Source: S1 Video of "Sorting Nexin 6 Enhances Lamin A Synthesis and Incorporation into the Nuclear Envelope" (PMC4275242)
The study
The authors ask how lamin A, a protein of the nuclear lamina, is trafficked in mammalian cells, and whether SNX6, a component of the retromer sorting complex, plays a part. They overexpress or silence SNX6 and follow tagged lamins by microscopy, flow cytometry and biochemistry.

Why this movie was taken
It is part of the work asking in which cell compartments lamin A is found when SNX6 is overexpressed. A live human U2OS osteosarcoma cell, cotransfected with GFP-lamin A (green), RFP-SEC61 (red, endoplasmic reticulum label) and HA-SNX6 (no fluorescent tag, not visible), was filmed by confocal time-lapse with a 63x oil objective at 37°C. The view is an Imaris 3D reconstruction in a single panel on a grey background; yellow marks overlap of green and red. The printed clock runs from about 30 min to 1 h 40 min, with a colour time bar at bottom right. The paper shows related stills at 10 min intervals; the movie's own interval is not stated. Scale bar 5 µm.

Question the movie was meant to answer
Where is lamin A in a cell overexpressing SNX6, how does it relate to the endoplasmic reticulum, and does this change over time?

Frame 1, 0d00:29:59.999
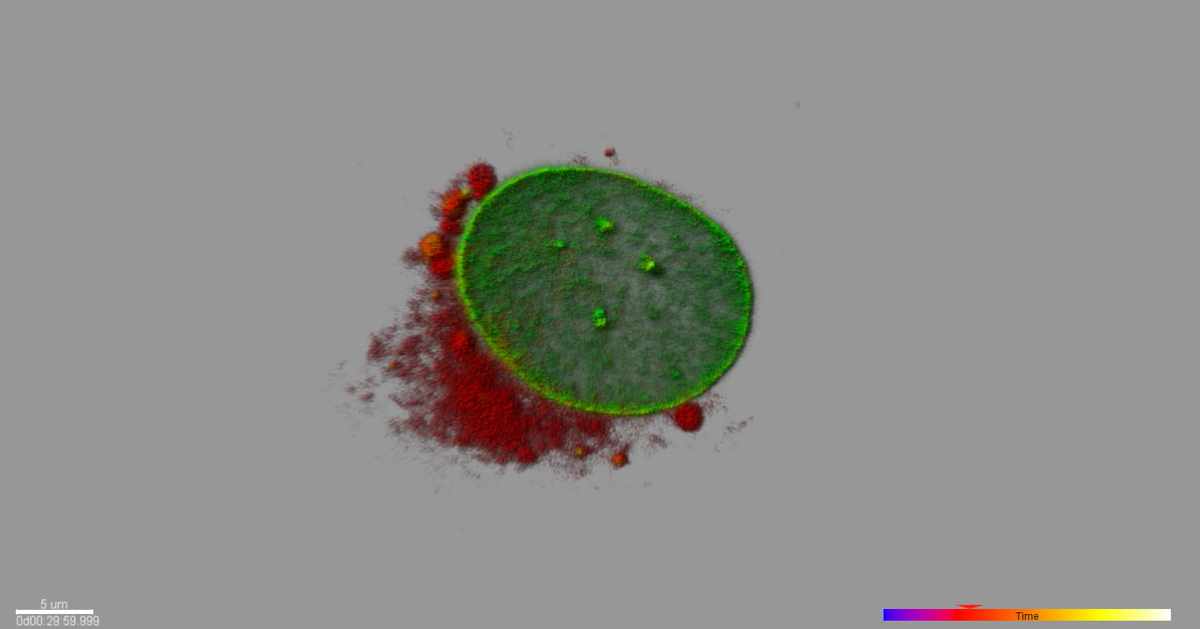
This U2OS cell already has an assembled nuclear lamina, the filament meshwork beneath the inner nuclear membrane, and GFP-lamin A is part of it. From other work, prelamin A is made in the cytoplasm, carries a nuclear localisation signal and enters through nuclear pores; its farnesylated tail is removed by ZMPSTE24, a protease found in both the ER and the inner nuclear membrane (PMC6078402). The ER, marked here by the translocon subunit SEC61, is continuous with the outer nuclear membrane, so it could be a staging surface for lamin A. The experiment asks whether excess SNX6, normally an endosomal retromer component, changes that route; SNX6 itself is invisible.

At 30 min the cell is in interphase with an intact nucleus: GFP-lamin A forms a continuous, smooth rim, with a weaker pool inside and four or so bright foci, which may be intranuclear lamin aggregates or lamina infoldings. The SEC61-labelled ER is massed on one side of the nucleus, along with rounded bodies 1–2 µm across, probably ER swollen or stacked by overexpression. A few of these also carry GFP-lamin A, hinting at a cytoplasmic pool on or in ER-derived membrane. Overlap along the rim is weaker evidence, because confocal resolution cannot separate the lamina from the adjoining nuclear membranes.

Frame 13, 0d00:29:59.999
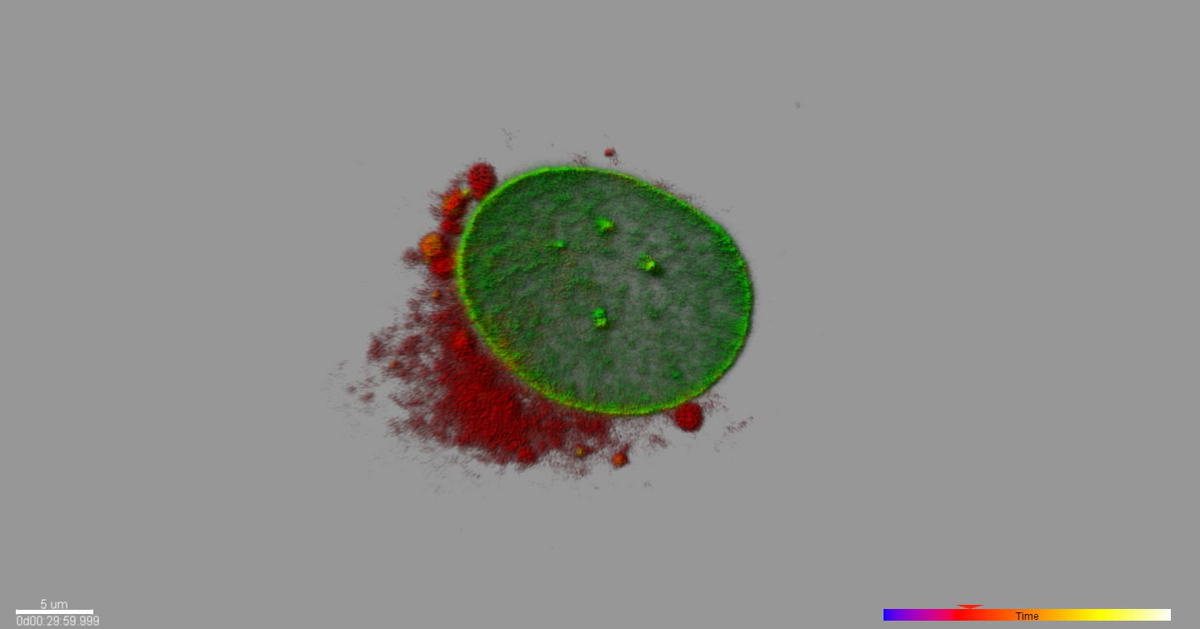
The cell has not moved on in biological time: the clock still reads 30 min, and the lamin A rim, the intranuclear foci and the SEC61-labelled ER bodies are all unchanged. This is the same time point shown again, so the match says nothing about how stable the lamina is or how fast lamin A exchanges between the ER and the nucleus.

The GFP-lamin A in a few ER-derived bodies fits cargo on its way to the nucleus, but also excess protein held or aggregated there by overexpression. Only later time points could help separate these, for example by showing whether those bodies gain or lose lamin A.

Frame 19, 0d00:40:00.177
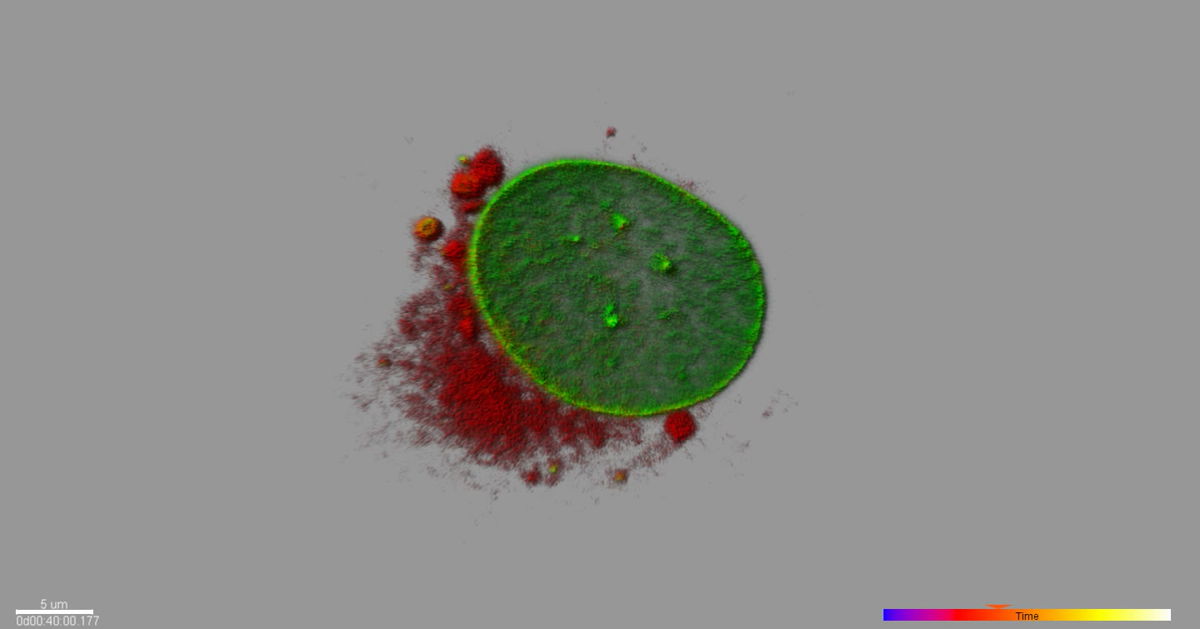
Over these ten minutes the cell rearranges its ER while the nucleus keeps its structure. The lamin A rim stays continuous and the nucleus keeps its size and oval shape, turning by only about 3°. The intranuclear foci shift with it by just under 1 µm and hold their relative spacing, so they are probably anchored to chromatin or lamina infoldings rather than drifting freely.

The SEC61-labelled bodies shift independently of the nucleus and of each other, through transport or ER remodelling that the frames cannot tell apart. The most lamin A-rich body, if it is the same one, separates from its neighbours and now sits almost 3 µm from the envelope instead of under 2 µm, still carrying both labels. A small lamin A-rich spot lies on the outer side of its cluster rather than between the bodies, and the adjacent body shows less lamin A than before. That could reflect release, but movement out of the focal plane would look the same. Two small lamin A-bearing structures at the ER margin below the nucleus are still present, with no loss of lamin A although the SEC61 signal of one has dimmed. Lamin A thus persists outside the nucleus with some ER-derived bodies, and no delivery to the nucleus is visible.

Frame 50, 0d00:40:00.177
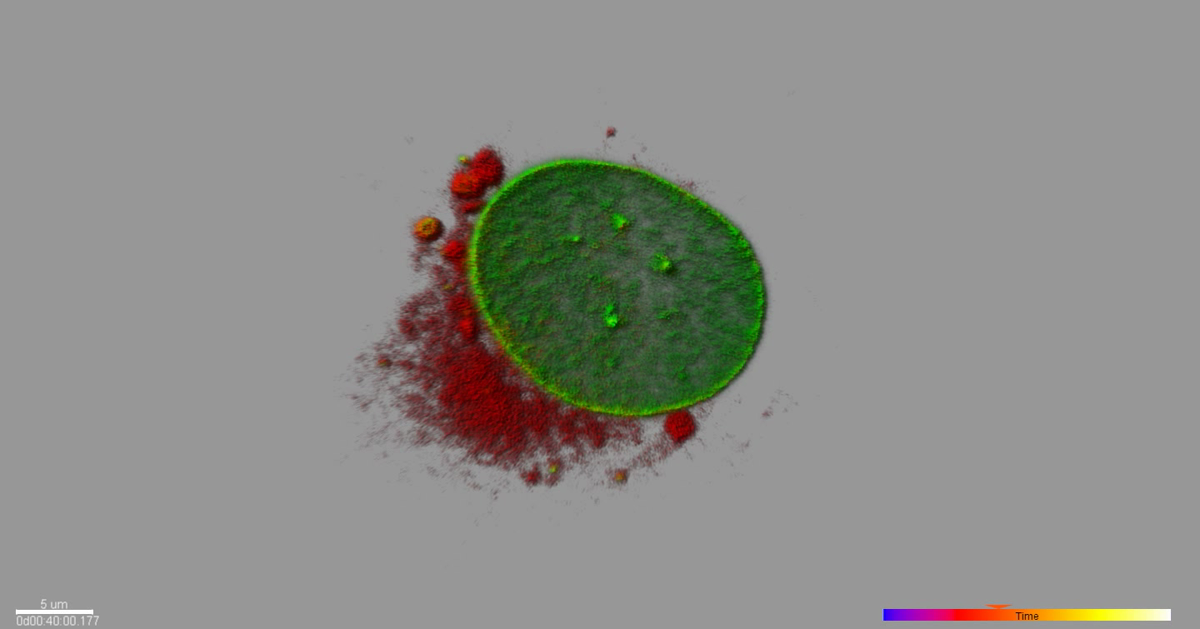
The cell has not advanced in biological time: the clock still reads 40 min, and the lamin A rim, intranuclear foci and SEC61-labelled bodies are unchanged. This is the same time point held, so it says nothing about how stable the lamina is or whether the lamin A-rich bodies stay in place.

The clock has so far jumped from 30 to 40 min with nothing between, which suggests that the cell was sampled about every ten minutes. ER tubules and vesicles in other mammalian cells can move many micrometres in that time, so matching individual bodies across the gap is provisional: some may have fused, split or been replaced unseen. What holds is that lamin A is found with some SEC61-positive bodies outside the nucleus at both times, while most of the ER mass carries little detectable lamin A.

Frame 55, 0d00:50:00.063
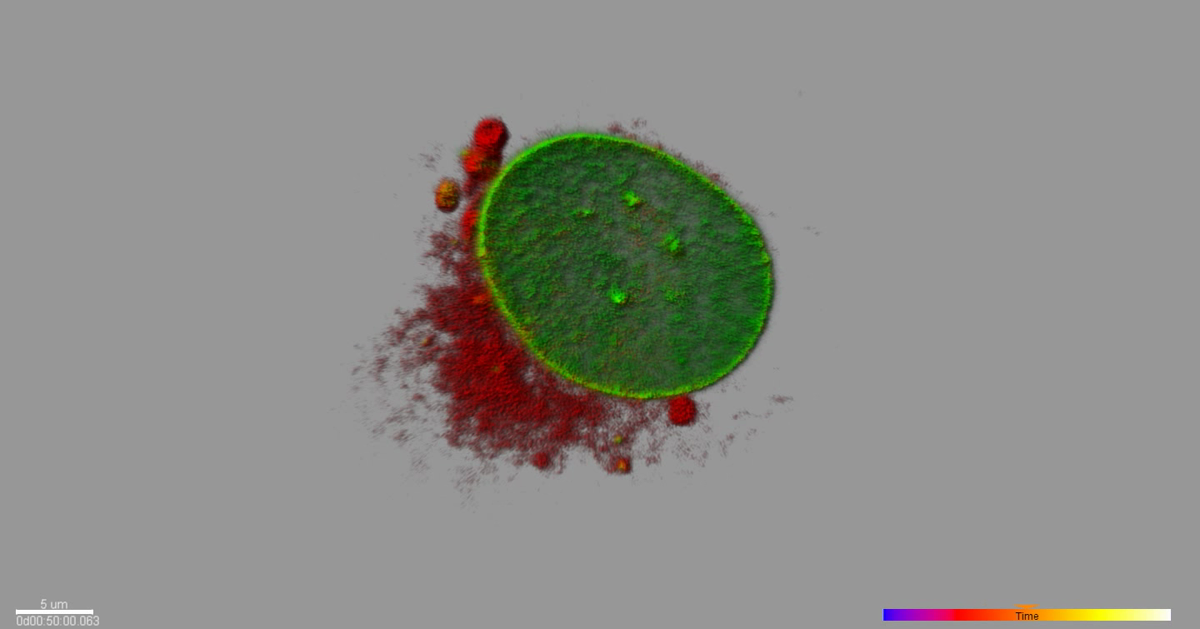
The cell keeps its nuclear lamina intact while the nucleus and the ER beside it shift together. The lamin A rim stays smooth and the nucleus holds its size, moving about 1.5 µm and turning by a few degrees at most, with its foci nearly fixed in relative position, which again fits anchored structures. The SEC61-labelled mass follows in the same direction, as expected of membrane continuous with the nuclear envelope, although cell or stage drift could contribute.

The ER-derived bodies shift by unequal amounts, so drift cannot explain everything. The likely same lamin A-rich body still carries both labels and now lies slightly closer to the envelope, so its earlier outward movement was not a lasting trend. The main part of the neighbouring body remains poor in lamin A, but its nucleus-facing side now shows some, so rotation or a focal change is at least as likely as the release I suggested at 40 min. The small spot on the outer side of that cluster and the two at the lower ER margin also persist. Extranuclear lamin A is therefore present over 20 min, with no visible transfer into the nucleus.

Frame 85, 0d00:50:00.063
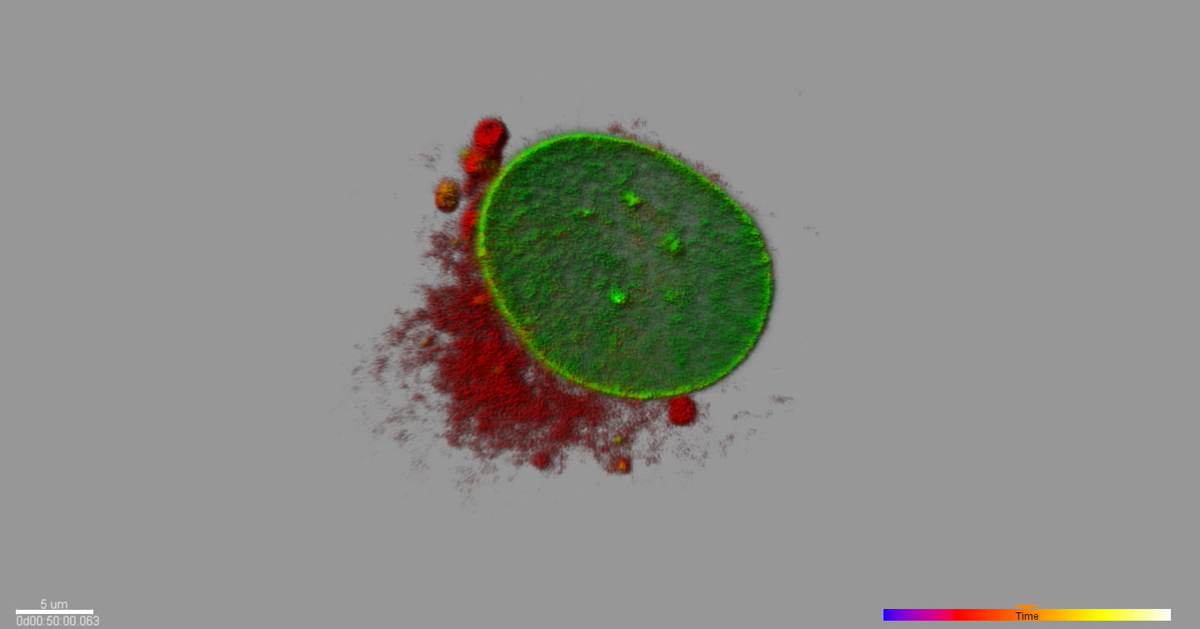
The cell has not advanced in biological time: the clock still reads 50 min, and the lamin A rim, intranuclear foci and SEC61-labelled bodies are unchanged. This is the same time point held, so it says nothing new about movement or exchange.

The held view does show how unevenly lamin A is shared among these bodies. The round body touching the lower nuclear envelope is rich in SEC61 but has little detectable lamin A, whereas the detached body and two small spots at the ER margin carry more, so closeness to the nucleus does not predict lamin A content.

My earlier notes were too quick to call all of these bodies swollen or stacked ER: some could be autophagic or lysosomal compartments that have taken up ER. In other cells, acidic lysosomes dim GFP more than many red fluorescent proteins, so a weak lamin A signal there need not mean that lamin A is absent.

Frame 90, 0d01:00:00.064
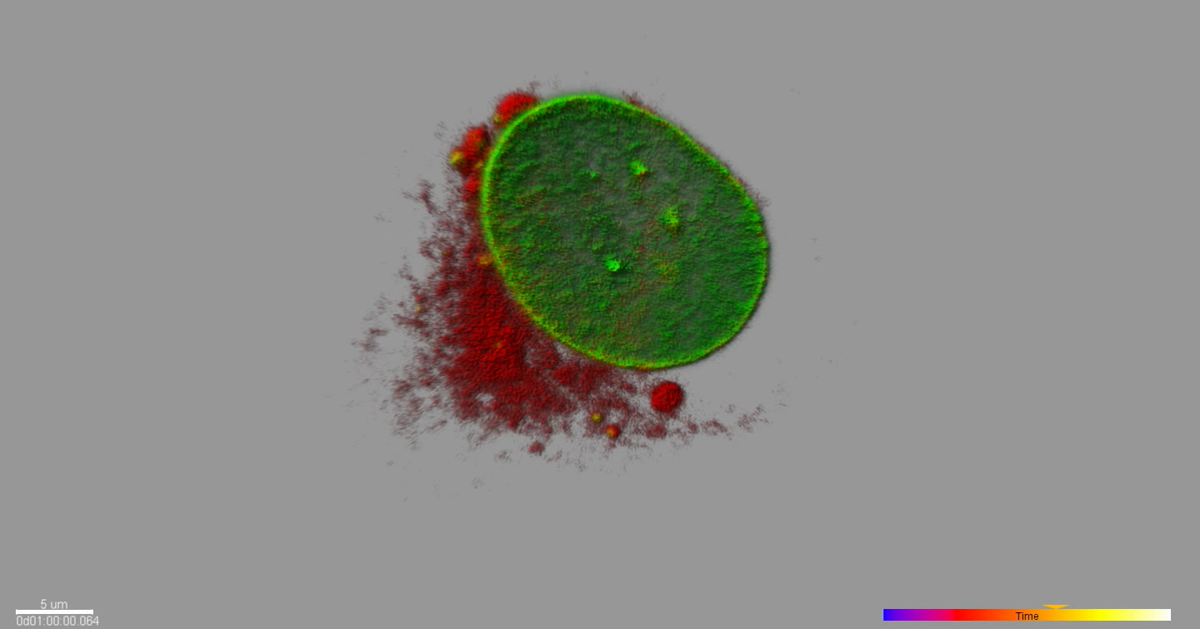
Over these ten minutes the nucleus moves about 2 µm and rotates by roughly 8°: the foci turn together and keep their spacing, so they behave as parts of one stiff structure held by chromatin and lamina. In other cells, cytoskeletal forces on LINC complexes can turn or move interphase nuclei; here, turning of the whole cell also remains possible, although the main ER mass shows no clear matching turn. The lamin A rim stays continuous.

The SEC61-positive bodies partly follow this turn but also move independently. The uppermost one now lies against the envelope, whereas the round, lamin A-poor body below has come away by just under 1 µm, so its contact was not a fixed attachment.

The broadly labelled, detached lamin A-rich body is no longer seen. A bright lamin A-rich spot sits on the outer side of the nearby cluster, so the body may have docked, fused or left the focal plane; but a smaller spot was already on that side of the cluster at 40 and 50 min, so this could equally be that spot, brighter or in better focus. A small lamin A-bearing spot also lies within the cluster close to the rim. The two small spots at the ER margin still carry lamin A, and no transfer into the nucleus is visible.

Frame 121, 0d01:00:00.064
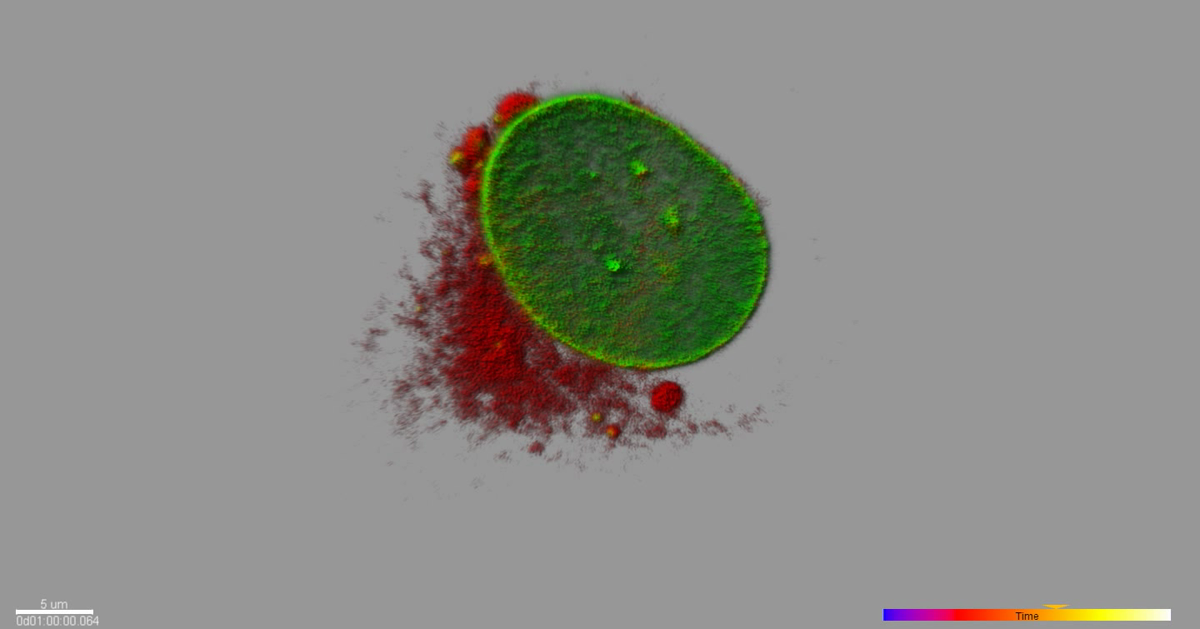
The cell has not advanced in biological time: the clock still reads 1 h, and the lamin A rim, intranuclear foci and SEC61-labelled bodies are unchanged. This is the same time point held, so it says nothing about whether the detached lamin A-rich body docked, fused or left the focal plane.

The held view does bear on the intranuclear foci. Two of them have faint SEC61 signal along one edge, as expected if the nuclear envelope folds inward and carries ER-continuous membrane with its lamina. The brightest compact focus shows almost none, so it is more likely a lamin A aggregate, and the foci may not all be one kind of structure. ER lying above or below the nucleus could also give that faint signal.

A small body carrying both labels touches the envelope on the ER-rich side. It could be lamin A near its destination, but contact alone does not show delivery.

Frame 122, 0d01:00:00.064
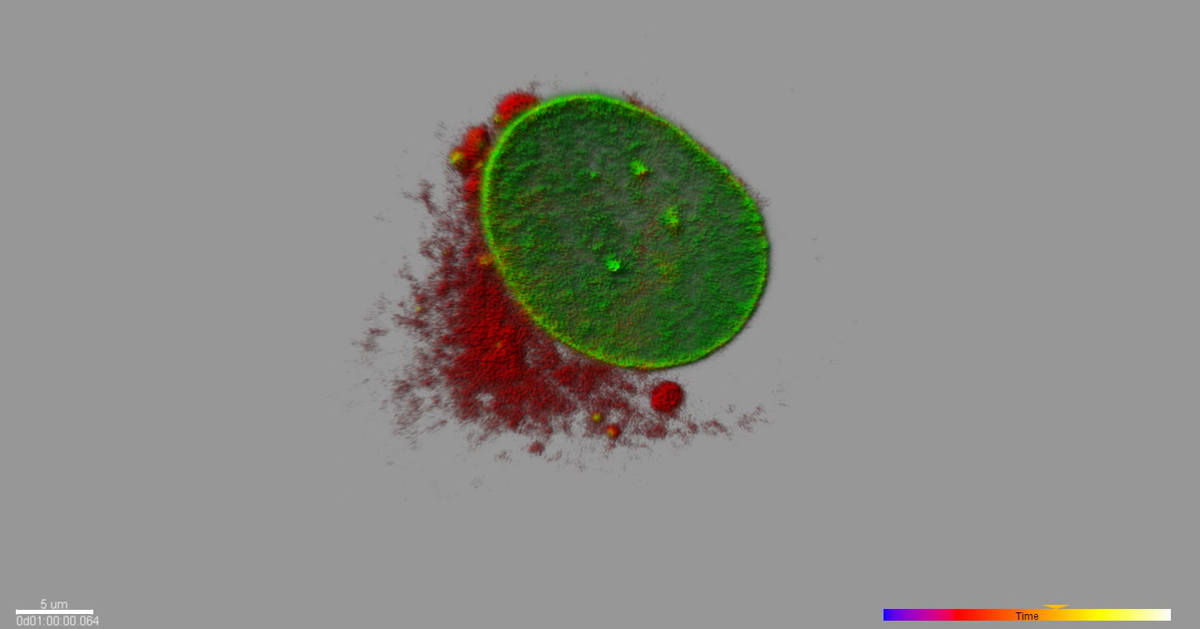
The cell has not advanced in biological time: the clock still reads 1 h, and the lamin A rim, the intranuclear foci and the SEC61-labelled bodies are all unchanged. This is the same time point held again, so it adds nothing about lamin A movement or exchange.

I leaned too far toward envelope infoldings for two of the foci: their faint SEC61 signal lies on the same side of both, so a slight offset between the two channels could produce it.

The envelope also shows graded SEC61 overlap. It is highest relative to lamin A along the side facing the main ER mass, about a quarter to a third lower beside the upper cluster of bodies, and lowest farther round, where little ER lies against the nucleus. That fits overlap set by how much ER adjoins each stretch, whether through continuity between ER sheets and the outer nuclear membrane or through blur from dense ER nearby, so it does not show lamin A entering there.

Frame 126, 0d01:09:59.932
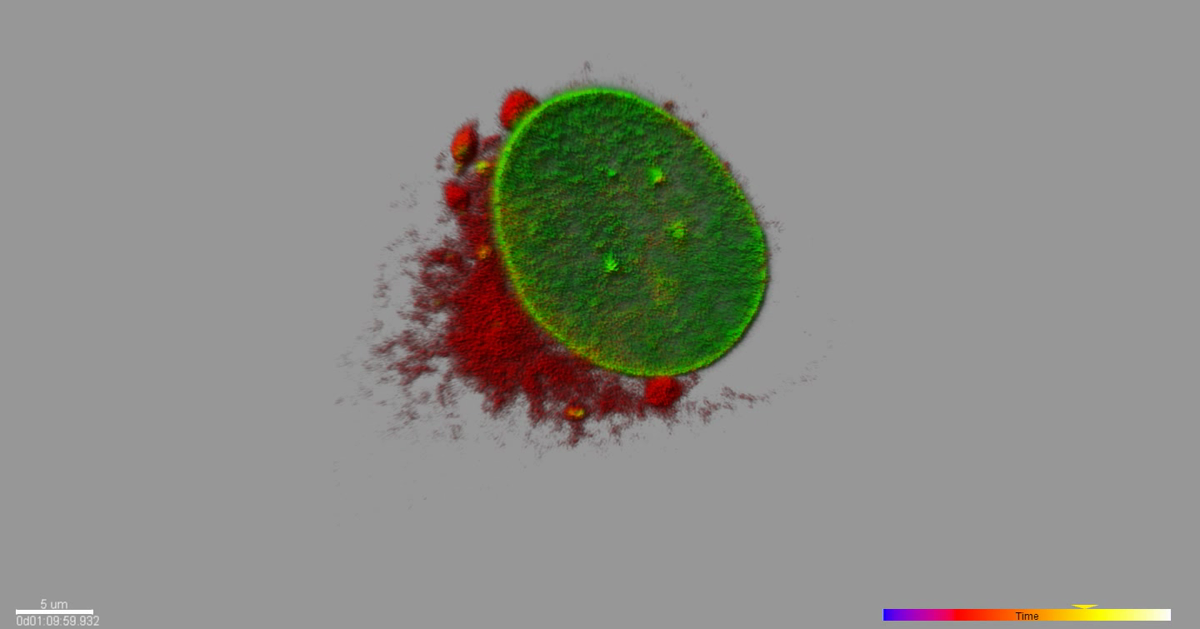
The nucleus turns by about 12° with almost no translation. Its oval outline and the intranuclear foci rotate together and the foci keep their spacing, as expected of a rigid lamina–chromatin structure. The large SEC61-positive bodies near the upper and lower envelope do not turn with it: each moves about 0.5 µm or less, where the nuclear surface beside them sweeps about 2 µm. The main ER mass also stays on the same side, with little turn of its own. The nucleus therefore appears to rotate within its cytoplasm, probably driven by cytoskeletal forces on LINC complexes, rather than turning with the whole cell.

The small body carrying both labels that touched the envelope now lies slightly away from it, still with lamin A, so contact did not end in visible delivery. The upper cluster has spread apart, leaving lamin A on one end of a separated body and in a spot nearer the nucleus. At the lower ER margin, the two lamin A-bearing spots are replaced by one paired structure, perhaps clustered or fused. Extranuclear lamin A thus persists to 70 min.

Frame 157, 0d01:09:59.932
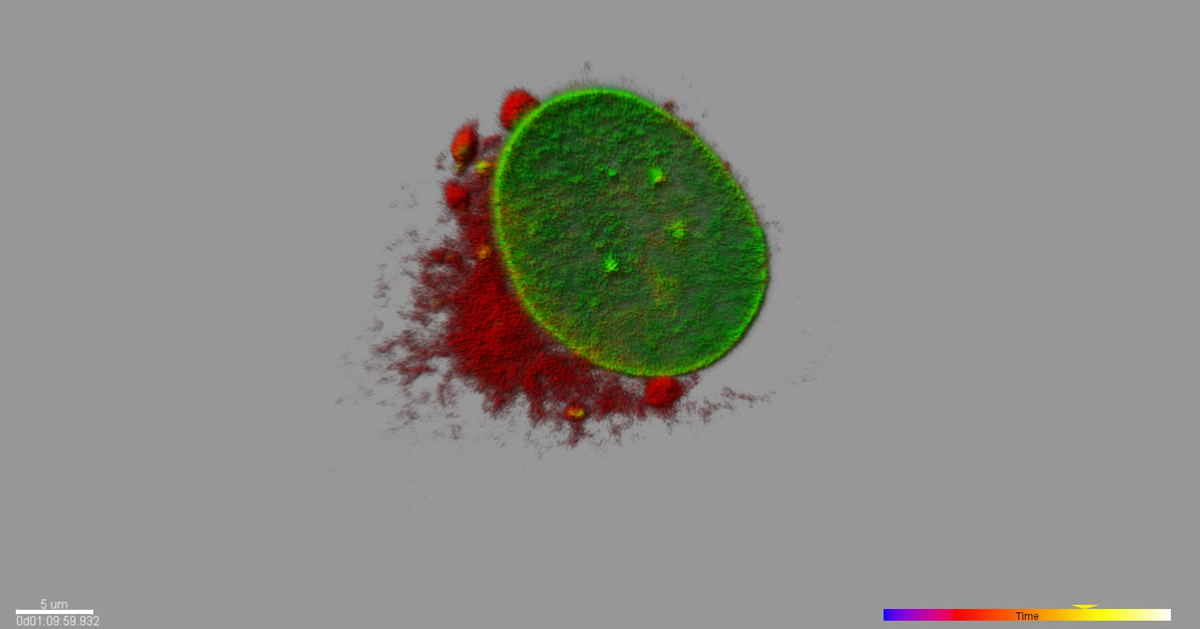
The cell has not advanced in biological time: the clock still reads 70 min, and the lamin A rim, intranuclear foci and SEC61-labelled bodies are unchanged. This is the same time point held, so it says nothing new about rotation or lamin A exchange.

The held view does qualify my case for the nucleus turning within its cytoplasm. The round lower body, about 1 µm off the envelope at 60 min, touches it again now, so these bodies move on their own and are poor reference points. The main ER mass, still on the same side, is the better evidence, though ER can also remodel within ten minutes.

The strongest SEC61 overlap on the rim still faces that ER mass, which fits overlap set by the adjacent ER, or its blur, rather than by a fixed patch of lamina. The turn is small compared with the breadth of that zone, so this is a weak test.

